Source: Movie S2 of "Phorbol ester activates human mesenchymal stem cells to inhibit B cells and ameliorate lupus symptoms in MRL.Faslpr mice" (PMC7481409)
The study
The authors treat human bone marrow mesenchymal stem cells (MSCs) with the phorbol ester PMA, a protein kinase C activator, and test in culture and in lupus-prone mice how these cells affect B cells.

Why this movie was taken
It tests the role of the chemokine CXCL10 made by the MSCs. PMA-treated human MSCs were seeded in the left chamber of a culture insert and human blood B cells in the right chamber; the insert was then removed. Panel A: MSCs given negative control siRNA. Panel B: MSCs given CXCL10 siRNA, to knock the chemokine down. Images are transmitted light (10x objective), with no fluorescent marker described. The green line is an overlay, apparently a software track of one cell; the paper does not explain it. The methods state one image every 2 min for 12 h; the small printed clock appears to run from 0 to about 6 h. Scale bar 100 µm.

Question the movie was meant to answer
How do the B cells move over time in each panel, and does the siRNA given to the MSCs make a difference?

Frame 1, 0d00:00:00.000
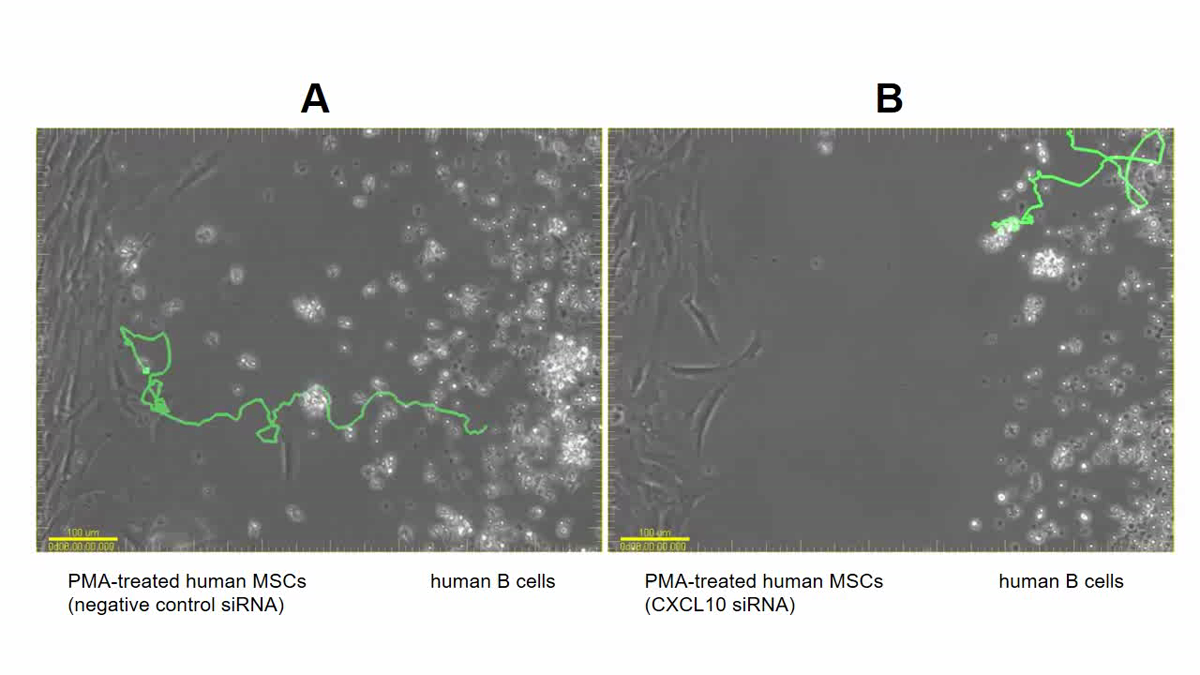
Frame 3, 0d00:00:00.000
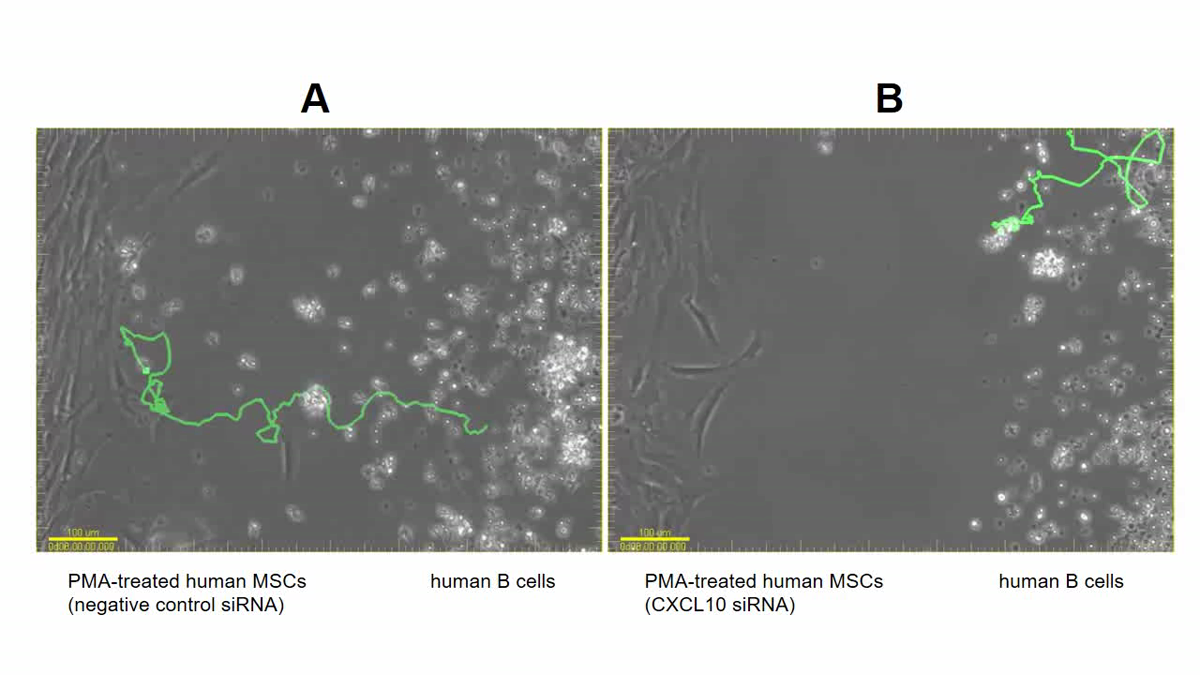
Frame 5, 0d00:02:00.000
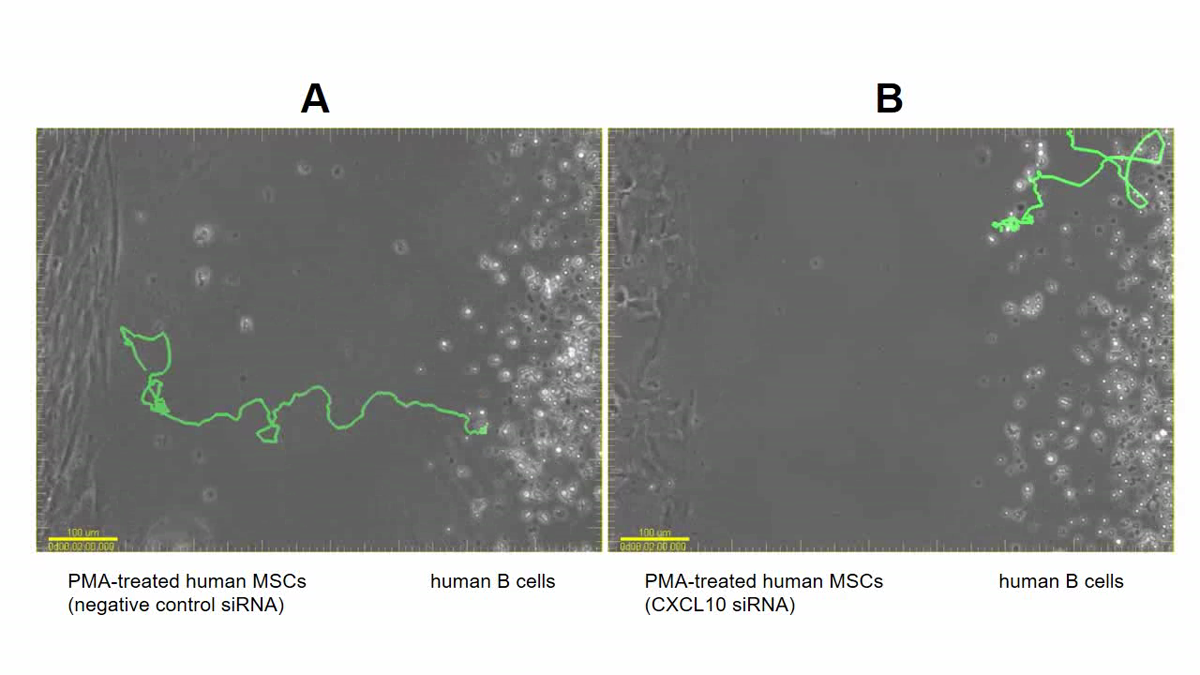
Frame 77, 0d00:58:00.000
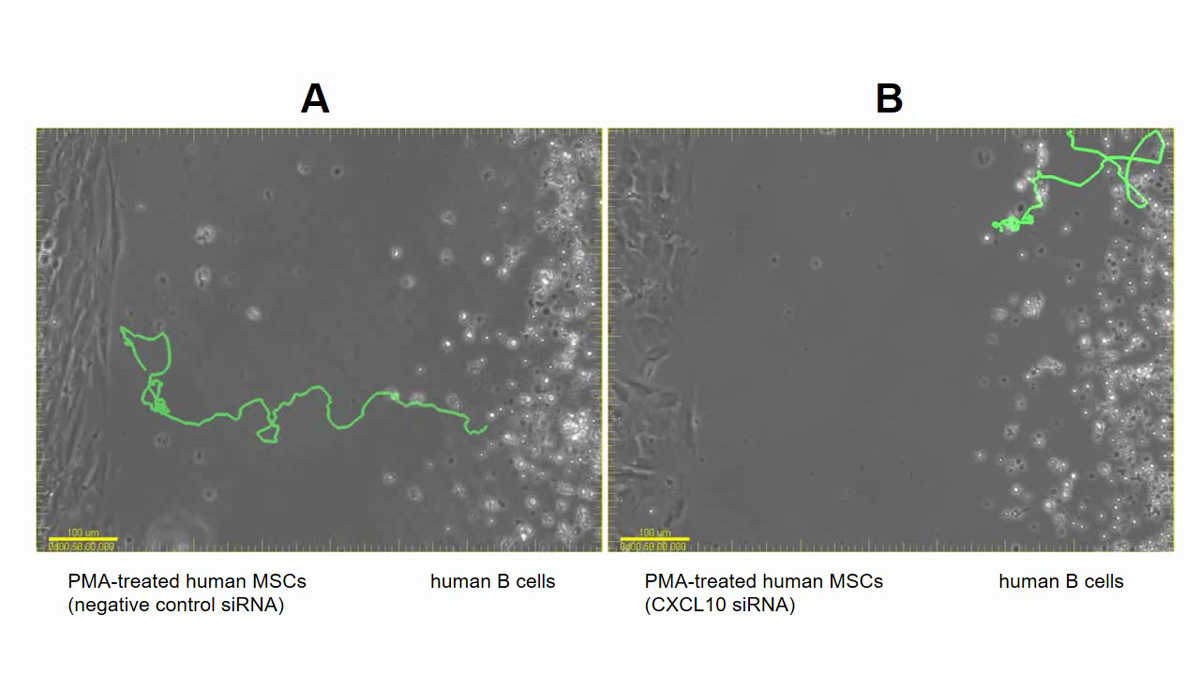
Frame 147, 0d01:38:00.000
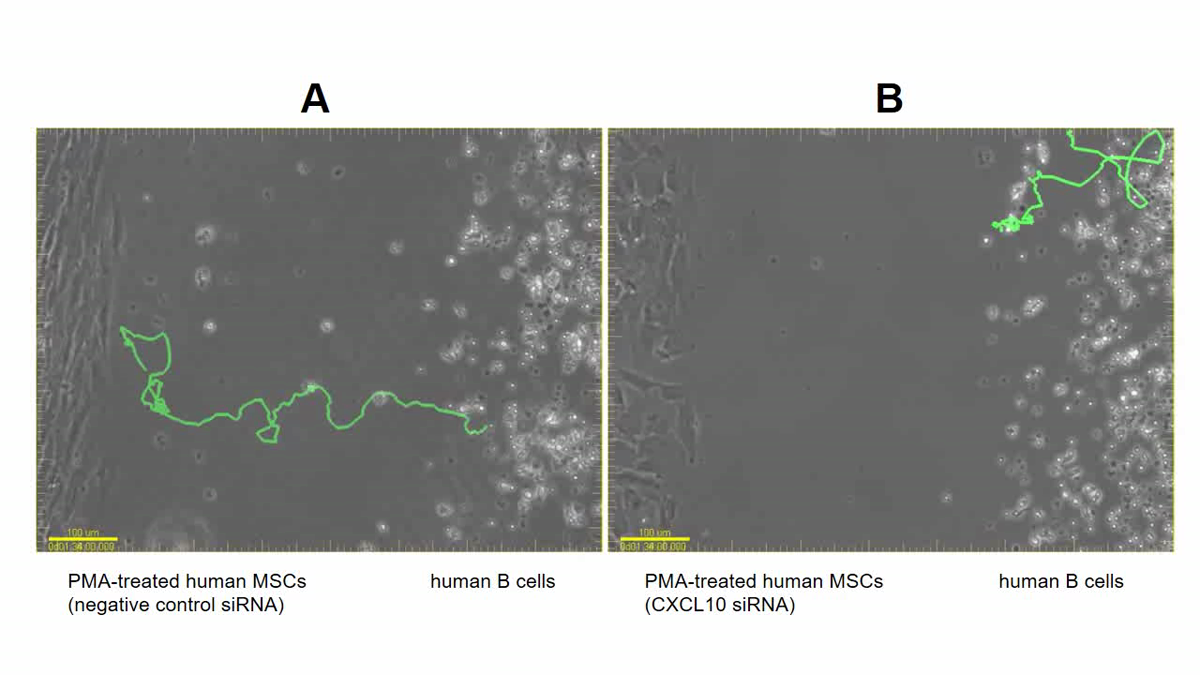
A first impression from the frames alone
Control cells spread through the gap instead of piling up at the MSCs, which fits increased random motility as well as chemotaxis. In the end state (shown in frames 1 and 549), control B cells are spread through the gap, densest near the seeded zone, and only a few sit beside the MSC sheet. Many tracks stop or run parallel to it. A strong stable gradient should concentrate responders at the source, while chemokinesis, or release from adhesion with dispersal from a crowded zone, would give a profile falling away from the seeded side. The panel difference could therefore lie in how many cells become motile or leave the crowd, not only in direction. Six hours may also be too short for accumulation at the source.

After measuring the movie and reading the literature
B cells drift toward stem cells, still arriving
In the one control field filmed, B cells are spread thinly across the gap after six hours as the reader saw, but 62 of 82 tracked moving cells went toward the stem cells, more than random wandering gives, and at that slow pace no pile-up is expected yet; what causes the bias is untested.

Tests that would settle cause (flattened gradient, far-side gap, flow marker, receptor block, more fields) cannot be run on this file. What follows is one field per condition.

The first reader saw that control B cells end up spread through the gap, not heaped against the MSCs. That is right: at 5.7 h the profile falls from about 15 per 58 um bin at the seeded side to 4-7 near the MSCs, whose two nearest bins hardly gained. The CXCL10-siRNA gap stays almost empty despite an equally dense front.

The reader inferred that random motility fits as well as chemotaxis, and named the refuting test: a forward bias in control cells. It is there. Of 82 motile gap tracks, 62 went forward, at 0.40 um/min [0.24, 0.55]; in the siRNA panel 8 of 21 did, and 35 of 73 at its edge against 101 of 122 in control. The bias remains after allowing for persistence (0.20 [0.10, 0.31]). Simulated walkers with no drift send 0.5-1.5 cells (at most 5) past x=300, against 15 observed; drift of 0.4 gives 13-17. Those biased walkers also leave the MSC side almost empty at 6 h, because the crossing takes about 20 h. So lack of pile-up does not argue against direction, a possibility the reader had raised. Figure 4D still shows a falling profile at 12 h.

One part of the reader's idea stands for these two fields: more cells at the crowd edge are motile in control (70 of 106 tracks v 18 of 65; 10 of 19 v 1 of 24 in the first hour). The panels differ in how many edge cells move as well as where they go.

Several results count against a simple chemotaxis reading. Forward bias is not significant in mid-gap (14 of 21) and absent beside the MSCs (3 of 7). Backward-going cells did not turn forward. In the siRNA panel 56 of 73 edge tracks drift parallel to the front, so a field can have a bias of this size that does not point at MSCs. Escape from the crowd and passive flow are therefore not excluded. The mouse movie's tracked bias is near zero but its linking is unreliable; S3 has no gap.

Attraction is the source paper's own claim. PMC5259742 used the assay with T cells, and PMC4916421 showed a chemokine raising both B cell motility and direction. The result is ordinary. Incidentally, the Figure 4D key appears swapped and the movie covers 6 h, not 12.

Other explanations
1. Random motility alone (chemokinesis): about 0.08. Against: 62/82 forward, intercept above zero, zero-drift walkers gain 0.5-1.5 cells (max 5) v 15. For: intercept not resolved away from the crowd; more edge cells motile in control. A mixture of motility and direction is likely.
2. Escape or repulsion from the crowd: about 0.2. For: bias clearest beside the crowd (101/122, 49/60), weaker farther out (14/21), absent at the MSCs (3/7). Against: siRNA front equally dense with 35/73 forward. Needs a gap on the far side.
3. Passive flow, tilt or field-specific bias: about 0.2. For: siRNA tracks 56/73 downward in all hours and thirds. Against: fixed objects and stage steady; shared frame-to-frame motion little above independence in control (0.056 v 0.042), although larger in the siRNA panel x (0.058 v 0.031). Not excluded.
4. Tracking artefact of the density gradient: about 0.03. Linker adds 0.07 or less at zero drift; siRNA front shows none.
5. Stopping or death at the MSCs: may add to the lack of pile-up; 7 tracks are too few.

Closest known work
PMC7481409 (source, opened): same cells and same conclusion of attraction; no step-bias test. PMC5259742 (opened), nearest outside paper: same insert design with T cells and CCL2 knockdown; leftward tracks in boxes, counts, and in a separate contact assay MSC chemokine knockdown did not change basal T cell speed. Differs: T cells, CCL2. PMC4916421 (opened): tracked A20 B cells; a CXCL12 gradient raised both motility and directed movement. Differs: purified chemokine, cell line. Left as new: only a step-level measurement of one published movie, and counts of motile edge cells.

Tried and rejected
Mouse movie tracking at two samplings: linker disagrees with influx, not used. Link-free correlation: agrees in control (0.57 [0.16, 1.13] at x 180-330, 8 min lag) but too noisy in the siRNA panel. Overlay as source of bias: tracks on the line dropped, bias kept. Stage drift: excluded. Frame 1 as a start: it is a poster. Raw mean forward velocity as proof alone: rejected, since zero-drift walkers can give up to 0.29.

